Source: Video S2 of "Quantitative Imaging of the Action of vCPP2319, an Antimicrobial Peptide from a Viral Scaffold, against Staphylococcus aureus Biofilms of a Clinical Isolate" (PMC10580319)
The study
The authors grow Staphylococcus aureus biofilms for 24 h, including those of a strain from a diabetic foot infection, and test a cationic antimicrobial peptide, vCPP2319, alone or with α-amylase, an enzyme that digests matrix polysaccharides.

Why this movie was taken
It is one of four (untreated, α-amylase, peptide, enzyme then peptide) used to compare biofilm structure. This one is the clinical-isolate biofilm given 0.13 mg/mL α-amylase, without peptide. SYTO 9 (green) stains the nucleic acid of all bacteria; the lectin WGA Alexa Fluor 633 (red) binds sialic acid and N-acetylglucosamine residues and is used to mark the matrix. Single panel, green-red overlay, confocal xy images, 63× oil objective, 15 frames described as sequential xy micrographs. Frame interval, scale and depth are not given; the frames seem to be a time series, but this is not stated outright.

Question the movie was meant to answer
How do the bacteria and the matrix stain look and behave over successive images in a biofilm exposed to α-amylase?

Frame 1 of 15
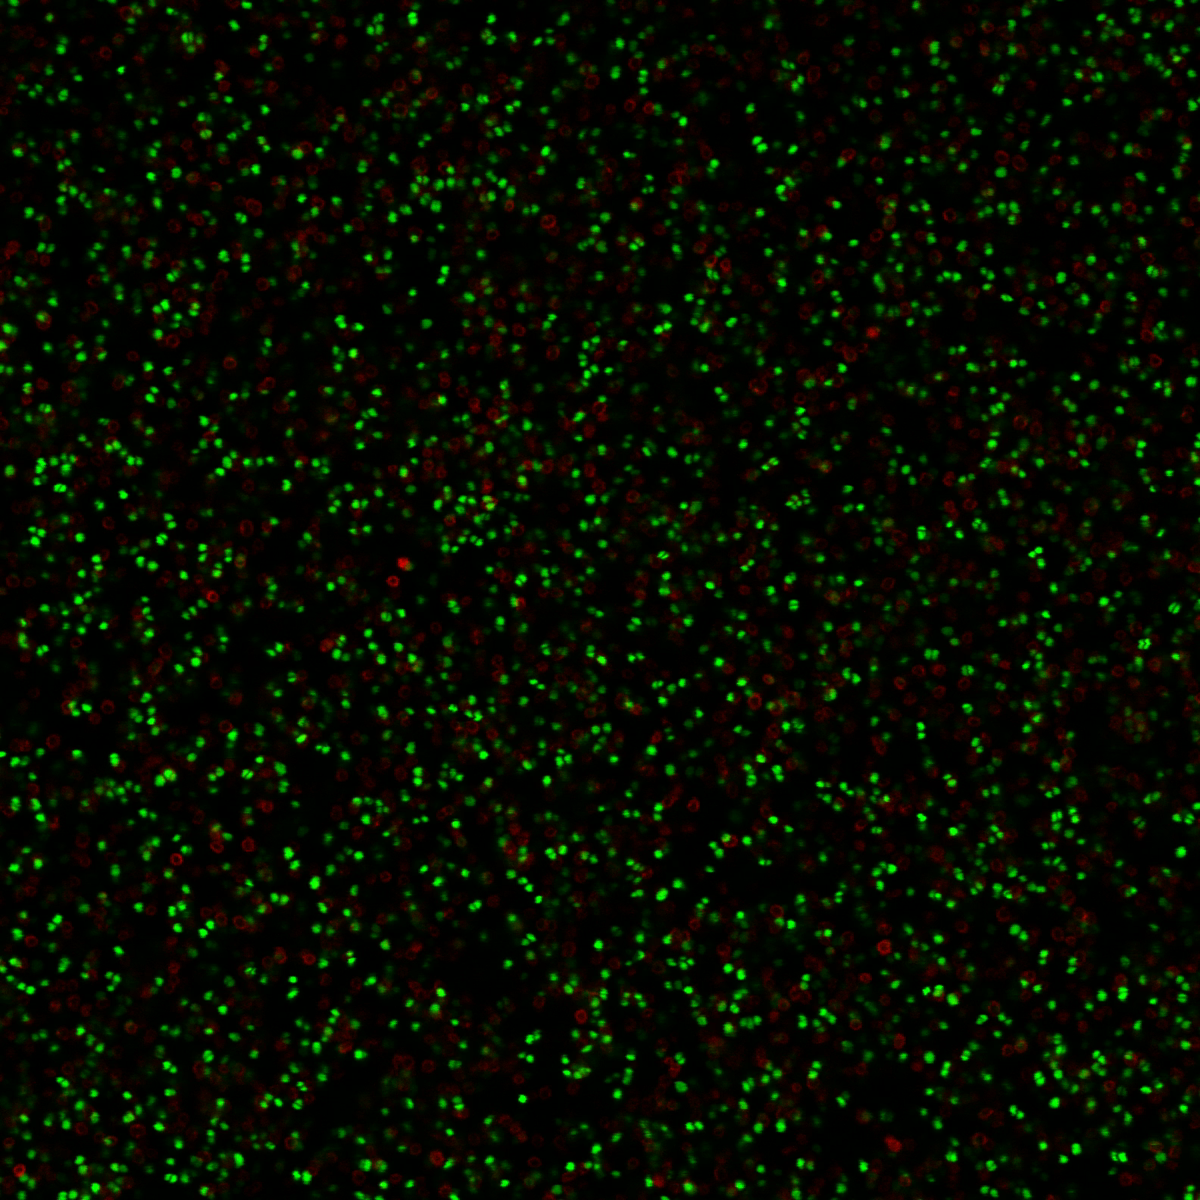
This is a biofilm of *Staphylococcus aureus*, a non-motile coccus that divides in successive planes and normally stays clustered, held by surface proteins, extracellular DNA and the polysaccharide PNAG. The experiment asks whether α-amylase loosens that scaffold, which could help a peptide get in later. The enzyme cuts α-1,4 glucose linkages, whereas PNAG is β-1,6-linked N-acetylglucosamine, so it is probably not a direct substrate. WGA could still fall if matrix or cells are carried away.

The population is a loose, fairly even scatter of single cocci, pairs and small groups with unstained gaps between them, rather than packed clusters. Many SYTO 9-bright cells are close-set doublets, as expected of cocci caught in or just after division, though SYTO 9 alone does not prove viability. WGA forms thin rings the size of one cell, not a continuous web, so it is mostly marking envelopes: WGA also binds peptidoglycan (PMC7177611), and PNAG may coat the surface.

The untreated biofilm of this study is packed, with about three and a half times as many SYTO 9 bodies in the field and nearly six times the mean WGA signal. The open state therefore fits an enzyme effect, if settings and depth were matched, but one field each cannot prove it. Most rings here have little SYTO 9 inside. Bright rings in the packed untreated biofilm are also poor in SYTO 9, so dead, emptied or badly stained cells are likelier than an enzyme effect.

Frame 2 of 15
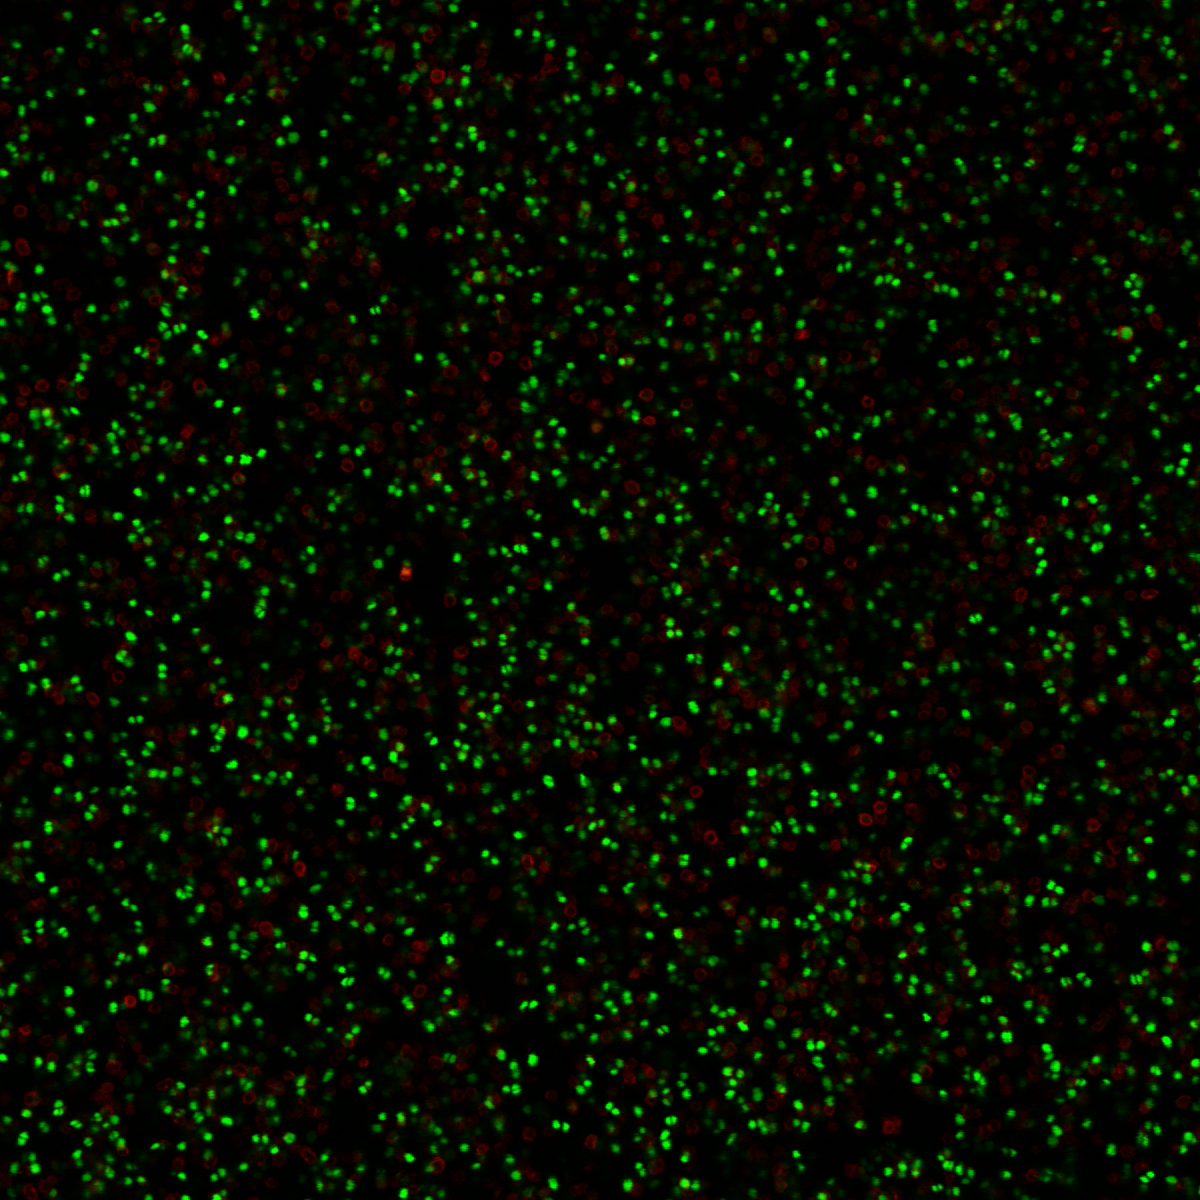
The cocci in this layer are not held in fixed places: almost none of the clusters and gaps can be matched to the previous frame, yet density and the even scatter are unchanged. *S. aureus* cannot swim, so loose cells are probably being carried by Brownian motion or fluid flow, as expected of a weakly bound layer. In the untreated movie of this study nearly every cell keeps its place from frame to frame, so exchange is not the normal state of this biofilm. A step in focus could also swap the cells here, but would have to spare the body described next.

One WGA-bright body stays within a cell width of its place. The ringed cell beside it has either left or closed up against it, and a weak SYTO 9 body touches it from a new side. It is perhaps stuck to the substrate or to residual matrix, free to pivot. Close-set doublets remain common, so whatever joins sister cells probably still holds in many pairs.

WGA rings and SYTO 9-bright cells remain mostly separate. Movement between channel scans could add to this, but the untreated cells, which hardly move, show WGA-bright rings poor in SYTO 9 too. The separation therefore probably reflects real differences between cells, including some that may be dead.

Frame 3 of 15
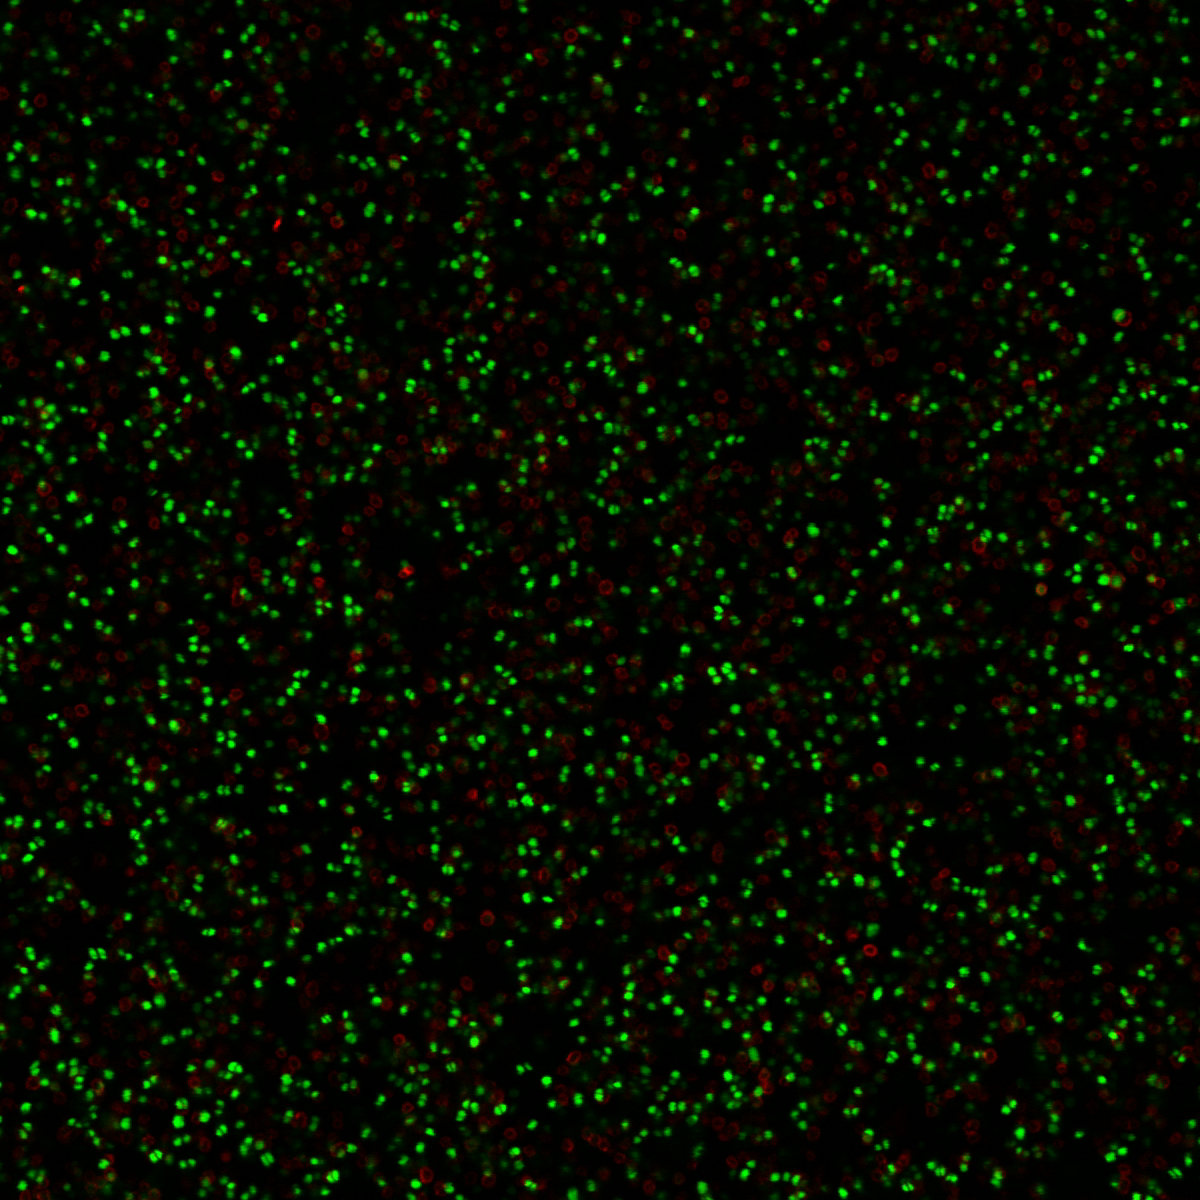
The cocci have rearranged again without thinning out or gathering into clusters, so this layer still behaves as a loose suspension, with no visible sign of progressive dispersal. The WGA-bright body noted earlier has hardly moved while nearly every cell around it has been replaced. It now resolves into two joined lobes, with a weak SYTO 9 body against one side, so it looks like a remnant of two or three attached cells rather than one particle. Its persistence in one thin plane makes a large focus step less likely and favours real movement of the other cells. It is probably held by the substrate or by matrix residue, though its changed orientation suggests that it can turn.

Doublets remain common, and a few cocci form a short curved row, which could be sister cells still joined or a chance alignment.

WGA still outlines separate envelopes, with no connecting web. At least one ring now clearly encloses SYTO 9 signal, so lectin binding and retained nucleic acid can occur in the same cell. This weakens the idea that ringed cells are necessarily empty, though most rings still look unfilled.

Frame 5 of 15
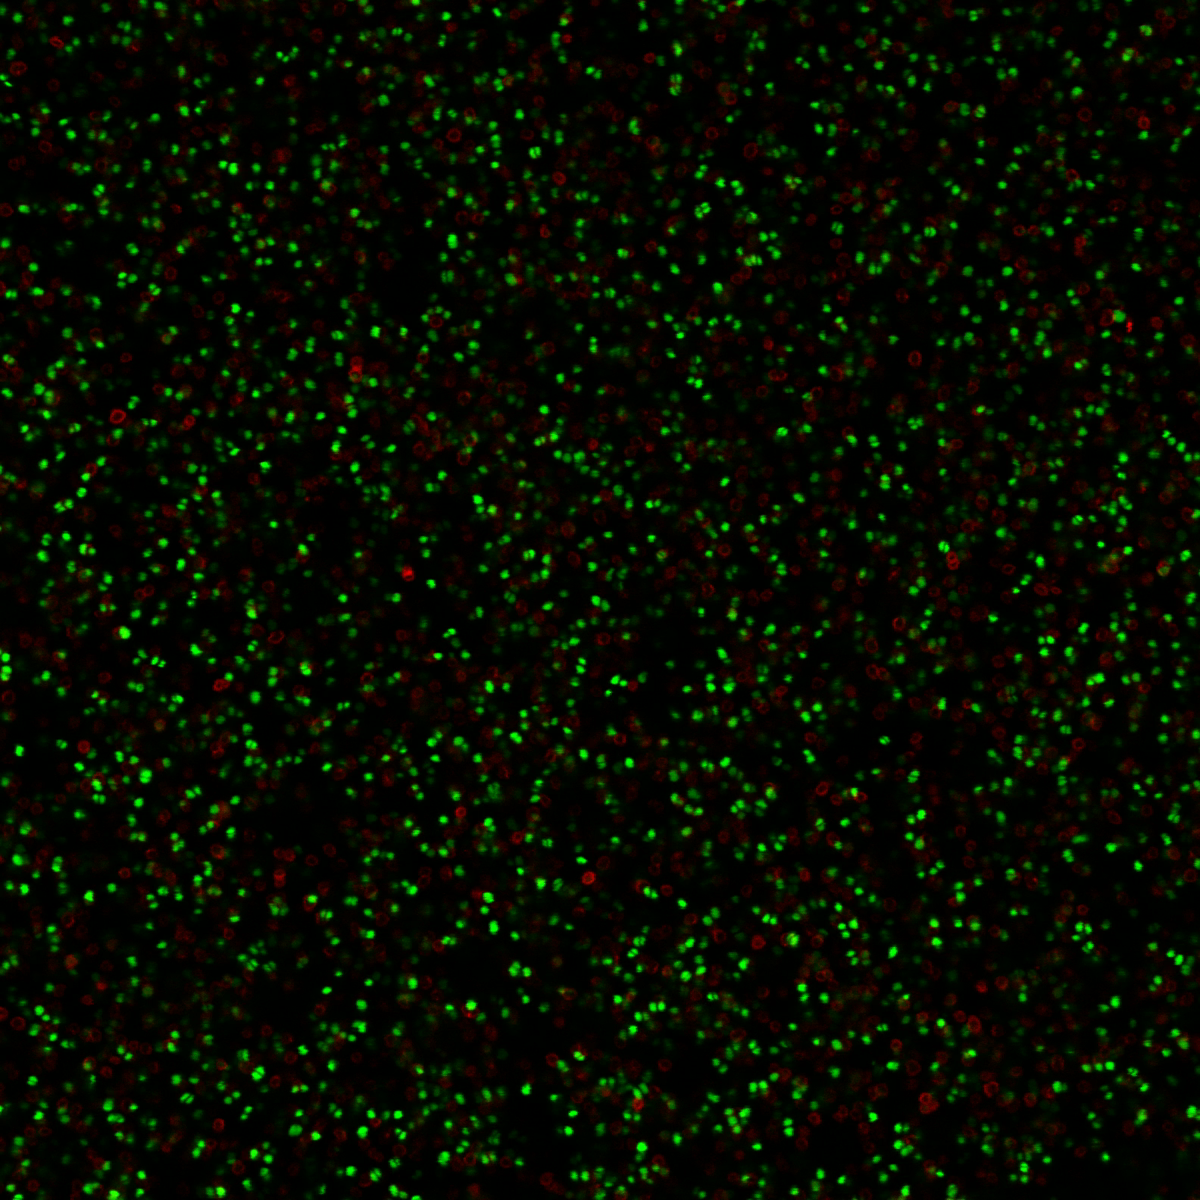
The layer is exchanging cells without changing its make-up: cocci that leave the plane are replaced by similar numbers, so this looks like a loose suspension at steady state rather than a biofilm still coming apart. Neighbouring frames again share almost no cell pattern, while density and the WGA rings stay about the same. The one WGA-bright body holds its place throughout, which supports an anchored particle among mobile cells. A free 1 µm coccus in water diffuses roughly a micrometre in a second, so Brownian motion alone could erase the pattern within seconds to tens of seconds, and flow faster still.

Sister cells remain paired despite this mixing, some divided by a narrow SYTO 9-free line, probably the septum. Their shared wall therefore seems to hold better than contacts between neighbours. The curved row is gone from its place, which does not show whether it was a real chain. Any loosening by α-amylase would have to predate these frames.

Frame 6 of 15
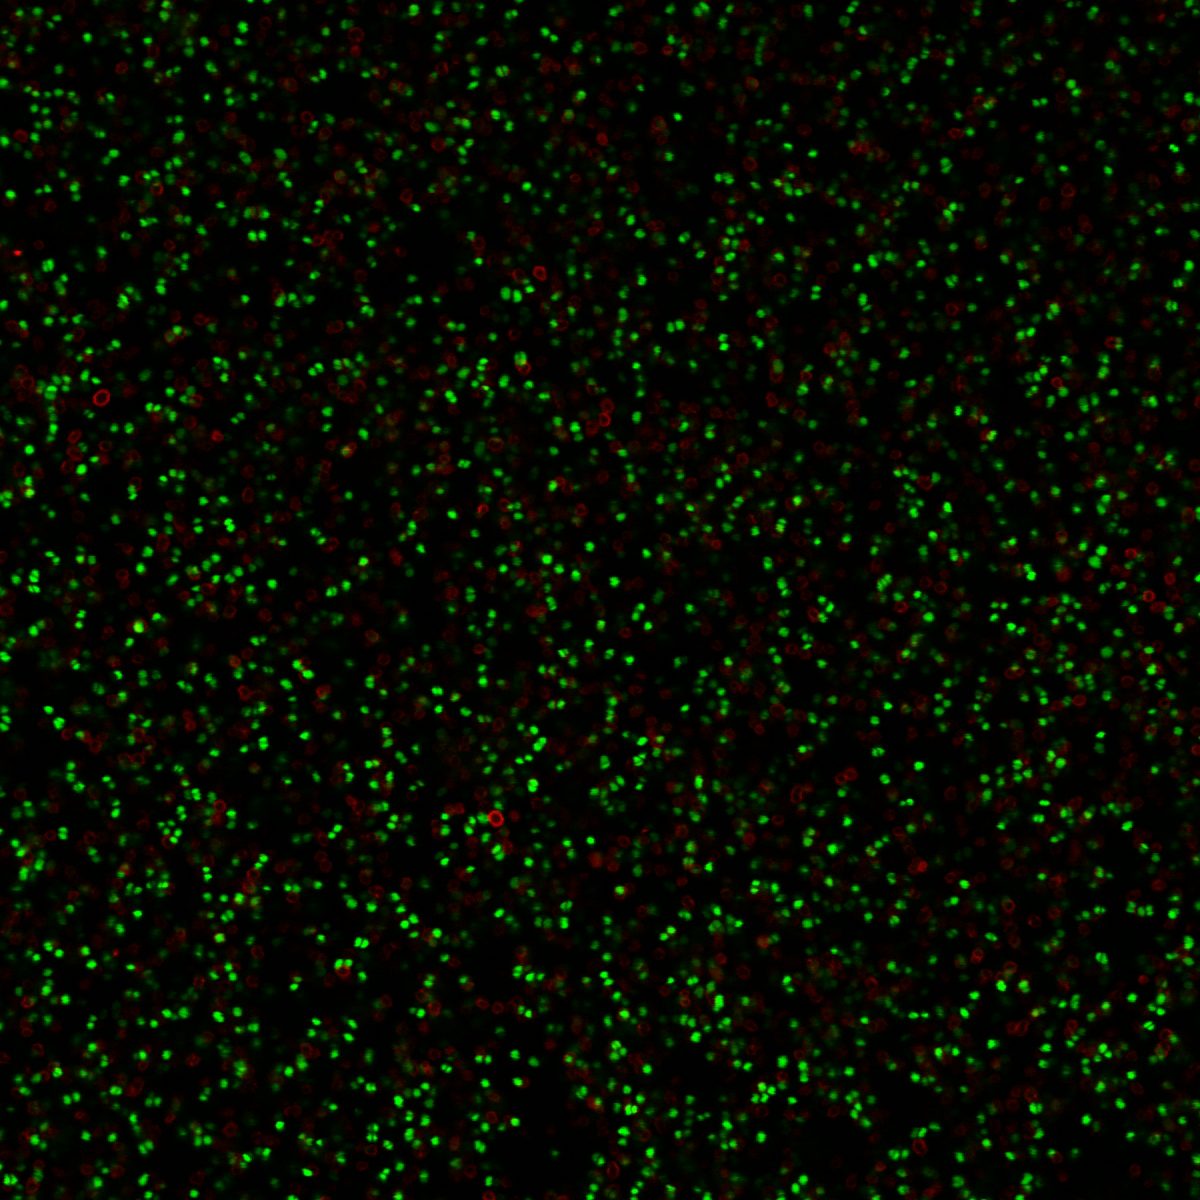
The layer keeps exchanging cocci at a steady overall density, with no sign that α-amylase is still thinning or dispersing it. The WGA-bright body that has stayed in one place since the first frame now appears only as a soft, dim patch, a little over a cell width from its last position. Two weak SYTO 9 bodies lie near it. It has most likely tipped or bobbed out of focus while still attached, as a remnant held at one point could, although a different out-of-focus cell cannot be excluded from this frame alone.

An especially WGA-bright, nearly empty ring now sits beside SYTO 9-bright cocci. A similar ring lay nearly three cell widths away in the previous frame and could be the same cell, displaced. It may be a coccus with an unusually exposed wall, or a ghost that has lost its nucleic acid, but one cell does not show matrix change.

Rings and doublets keep compact, undistorted outlines, so the cells move little while each is scanned, yet enough between frames to erase the pattern. That fits passive drift and could still separate the two signals if the channels were scanned one after the other.

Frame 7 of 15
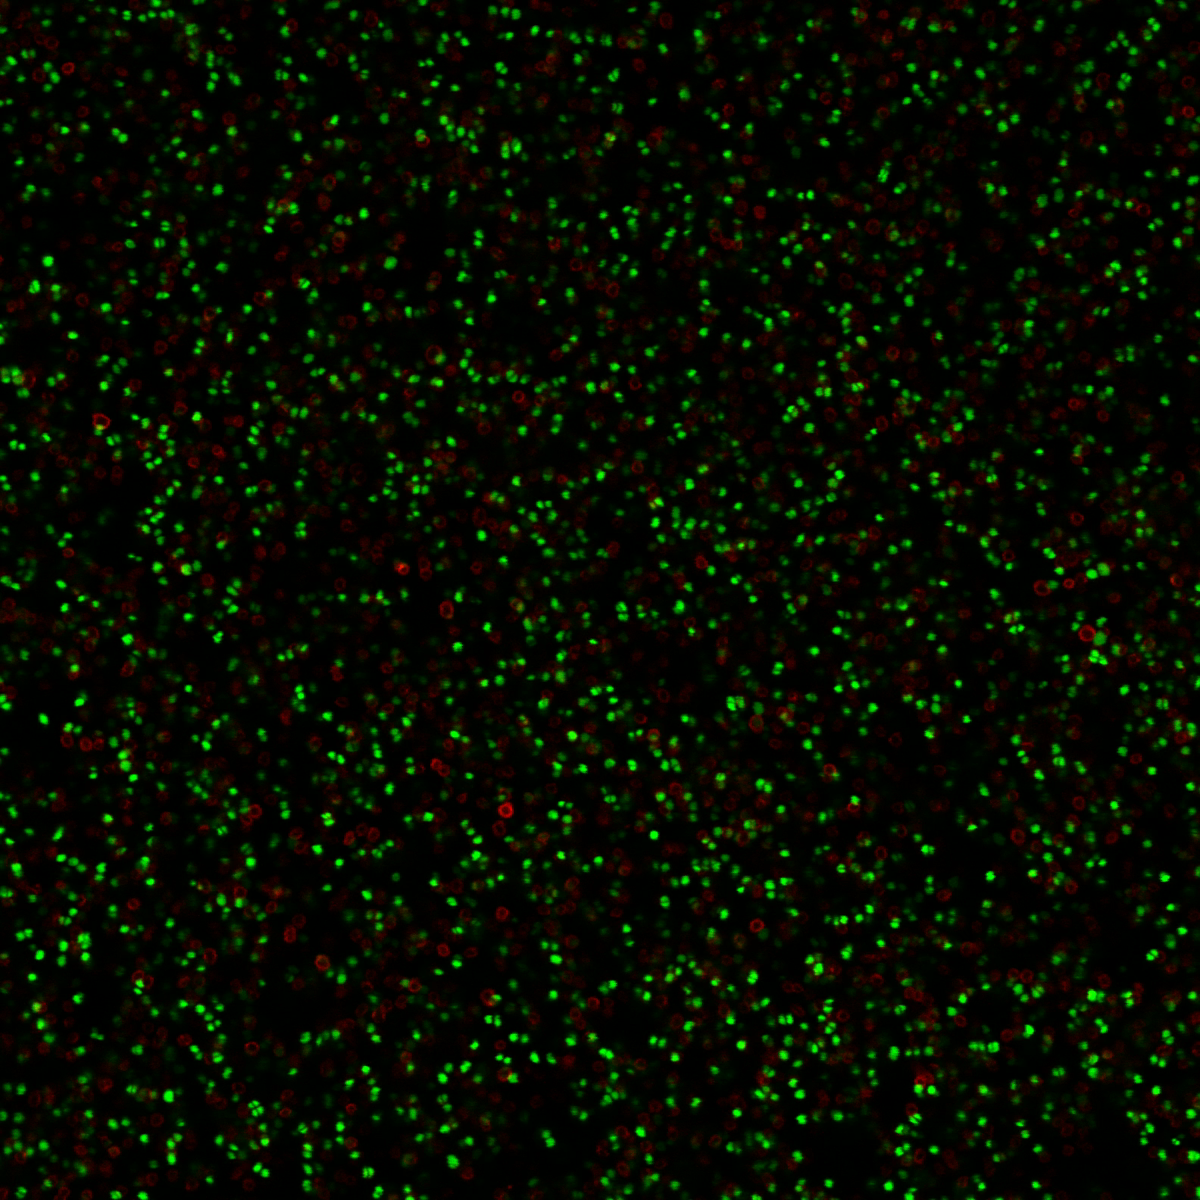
The layer still trades cocci through the plane at an unchanged density, with no sign that α-amylase is dispersing it further, but two WGA-bright bodies can be followed against this background. The body held since the first frame is sharp again within a cell width of the soft patch seen last time, so it had probably only left focus. The unusually bright ring noted last time reappears about one cell width away, while the SYTO 9-bright cocci that touched it are gone. Strong WGA bodies in general lie within about three cell widths of one in the preceding frame far more often than chance would give. Independent Brownian motion over short distances fits this, with one remnant tethered and the rest free, although slow local flow remains possible.

The brightest free ring again holds little SYTO 9. A cell that has moved so little between frames should hardly shift between channel scans, so displacement explains this one poorly. It is more likely a ghost depleted of nucleic acid, or a cell the dye enters badly. That need not apply to the fainter rings.

